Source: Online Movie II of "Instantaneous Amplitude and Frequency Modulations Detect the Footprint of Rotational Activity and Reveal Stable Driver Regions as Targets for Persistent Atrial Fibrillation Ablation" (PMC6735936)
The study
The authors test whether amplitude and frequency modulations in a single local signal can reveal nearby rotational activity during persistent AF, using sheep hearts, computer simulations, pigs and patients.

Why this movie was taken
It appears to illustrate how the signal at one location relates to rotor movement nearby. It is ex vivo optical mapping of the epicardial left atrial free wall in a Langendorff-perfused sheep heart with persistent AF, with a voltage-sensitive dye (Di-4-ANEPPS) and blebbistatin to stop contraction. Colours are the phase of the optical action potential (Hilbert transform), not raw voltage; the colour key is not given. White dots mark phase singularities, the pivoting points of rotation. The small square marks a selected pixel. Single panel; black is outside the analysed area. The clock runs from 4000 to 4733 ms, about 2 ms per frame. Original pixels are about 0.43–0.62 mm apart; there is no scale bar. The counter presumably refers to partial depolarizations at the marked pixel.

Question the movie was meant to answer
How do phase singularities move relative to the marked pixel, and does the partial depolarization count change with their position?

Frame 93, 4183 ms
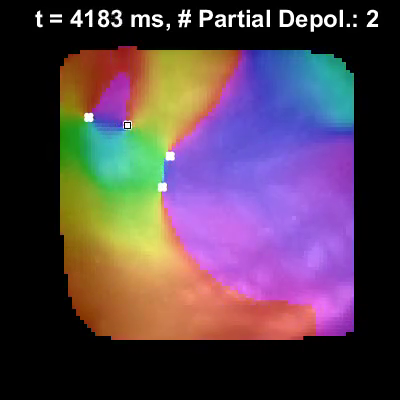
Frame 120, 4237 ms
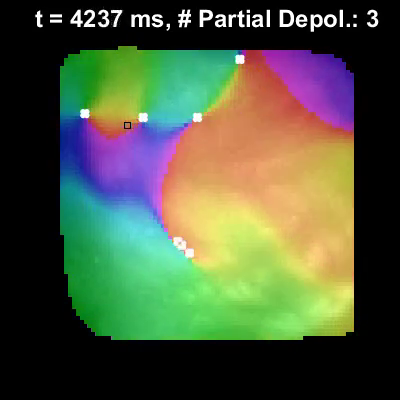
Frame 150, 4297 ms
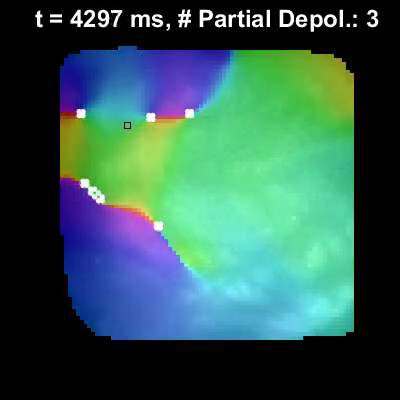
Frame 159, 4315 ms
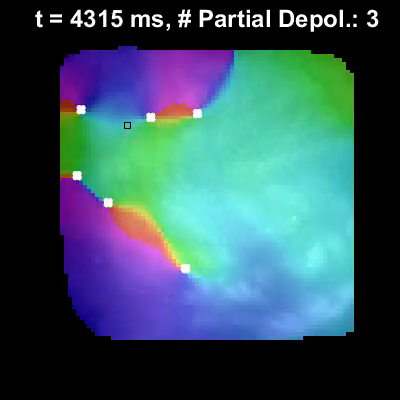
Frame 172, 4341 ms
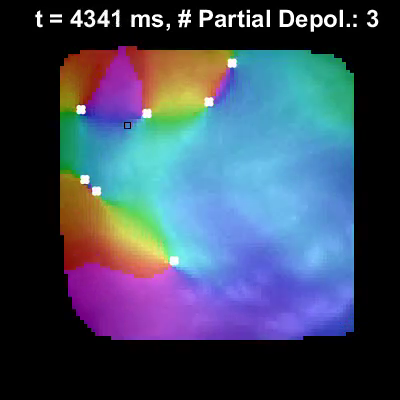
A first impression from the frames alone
The two extra counts match two pivot excursions onto the pixel, suggesting topological phase slips. Seen: five joint fronts account for counts 1, 3, 4, 5 and 7. The two remaining counts (2 at about 4169 ms, 6 at about 4604 ms) come with the two episodes in which the pivot moves onto or across the pixel. After the second, the pixel goes from early-cycle phase beside the pivot (about 4624-4627 ms) to late-cycle phase (about 4647 ms) in roughly 20 ms, much faster than its neighbours progress. Established: when a singularity passes a site and returns on the other side, that site can gain one whole phase turn relative to its surroundings. Inference: a pivot excursion would then insert exactly one extra cycle, so the number of closely spaced pairs would count pivot crossings and not only weak upstrokes. The crossing is clear for count 6. For count 2 the pivot overlaps the pixel, but a full crossing is less certain.

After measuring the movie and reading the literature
Rotor pivot on a pixel accompanies extra upstrokes
In one fibrillating sheep atrium, two of seven small upstrokes at one spot occur while a rotating wave's pivot is on or just past that spot, but one of the two shows no visible extra cycle there and the other cannot be decided from the movie.

What could not be tested: the movie has no raw voltage, and white markers hide the pixel at both decisive moments. One planned test went against a simple topological rule.

A rotor pivot is where all phases meet. A spot beside it can be activated by fronts on either side, so a small pivot movement can change which front reaches it. The first reader saw that two of seven partial depolarizations accompany pivot excursions onto the marked pixel and proposed one extra cycle per excursion.

The coincidence is seen. The nearest singularity is 1.4 and 1.9 cells away at counts 2 and 6, and 2.8-8.9 cells at the other five. Only two excursions bring a singularity within 1.6 cells. In the second the pivot crosses and returns; in the first it stops on the pixel and leaves on the side it came from.

I converted colour to phase and compared turns gained with the winding of the pivot's path. In excursion 1, 3 of 10 enclosed cells gained at least 0.70 turn, or 6 of 10 if hidden steps are assumed forward; 140 of 140 unmasked cells outside gained none. In excursion 2, 0 of 3 enclosed cells agreed robustly. All enclosed cells are partly masked.

At count 2 the pixel's phase stalls, 0.87 then 0.78, like its left neighbour, while the cell to its right completes a cycle. The published bump peaks at displayed phase 0.78; five other peaks lie at 0.36-0.51. I infer a ripple, perhaps blur or coupling from the neighbour. The path's nominal winding at the pixel is 0.99, which speaks against this, but the path passes within 0.1 cell and cannot decide.

At count 6 the phase does wrap, with tissue to the right, then jumps about half a cycle as the pivot returns. Net gain is 0.19 or 1.19 turn. Intermediate colours and voltage favour the larger value; nominal winding, 0.08, does not.

Closely spaced upstrokes cluster near pivots: 158 of 1857 intervals within one cell, 65 of 2436 at one to three, 0 of 11,654 beyond. The clustering recurs in Movies I, V and VII, with I not independent and V noisy far away. Direct crossing is therefore not required.

The source already plots all seven events in Online Figure II and attributes them to repeated crossing by the rotational wavefront; its standard 79 ms refractory limit on this signal exceeds these short intervals. What is left is one suggestive case: upstroke count and phase turns may differ beside a pivot. Unmarked voltage from neighbouring pixels would settle it.

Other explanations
1. Each excursion adds exactly one turn at the pixel (first reader). For: nominal winding 0.99 in excursion 1; 3-6 of 10 enclosed cells gain about a turn; wrap seen at count 6. Against: stall at count 2 (a hidden turn needs +0.92 cycle in about 20 ms); 0 of 3 in excursion 2; nominal winding 0.08 at the pixel for count 6. Both counts: 0.1.
2. Optical blur, smoothing or electrotonic spread across the core. For: full cycle one cell away at count 2; tiny bumps #2 and #6. Against: displayed phase wraps at count 6. Main cause of count 2 0.65, of count 6 0.3. Untested.
3. Oversensing, noise or contralateral layer, warned of by the authors. Their usual refractory limit for this signal is 79 ms, longer than the 64, 72 and 71 ms intervals. For: low amplitude. Against: timing with the pivot; 0 of 11,654 short intervals beyond 3 cells. 0.1.
4. Phase defect line: the marked singularity jumps along a block line. For: abrupt colour border, marker held for many frames. Compatible with the best explanation, not separable here. 0.4.

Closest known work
PMC6735936 (opened; nearest): same pixel and events, extra partial depolarizations from a meandering core. Left as new: only that the two extra counts may differ in whether they complete a phase turn.
PMC8494009 (opened, passages): phase is abruptly different across a block line and detected singularities jump along it. Differs: no turn count per excursion in the passages read.
PMC4234245 (opened, passages): multi-component electrograms at simulated rotor pivots. Differs: entropy of bipolar signals.
PMC13705599 (not opened, search result): phase defects cause false singularity detection.
Ten searches returned no direct turn count per pivot loop; openly licensed titles and abstracts only.

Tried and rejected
Total turns at the pixel: 5.08 by shortest steps, 6.08 with a forward return at count 6, so undecided. Loop winding for excursion 2: 0 of 3 enclosed cells agree robustly. The forward rule across masks limits steps to -0.15 to +0.85, so it cannot itself test a +0.92 turn at count 2, and it creates apparent gains in 3 of 18 masked cells outside the first loop. Colours inside the square: limited by marker and compression bleed. Movie I as unmarked copy: same dots plus crosses, coarser sampling.

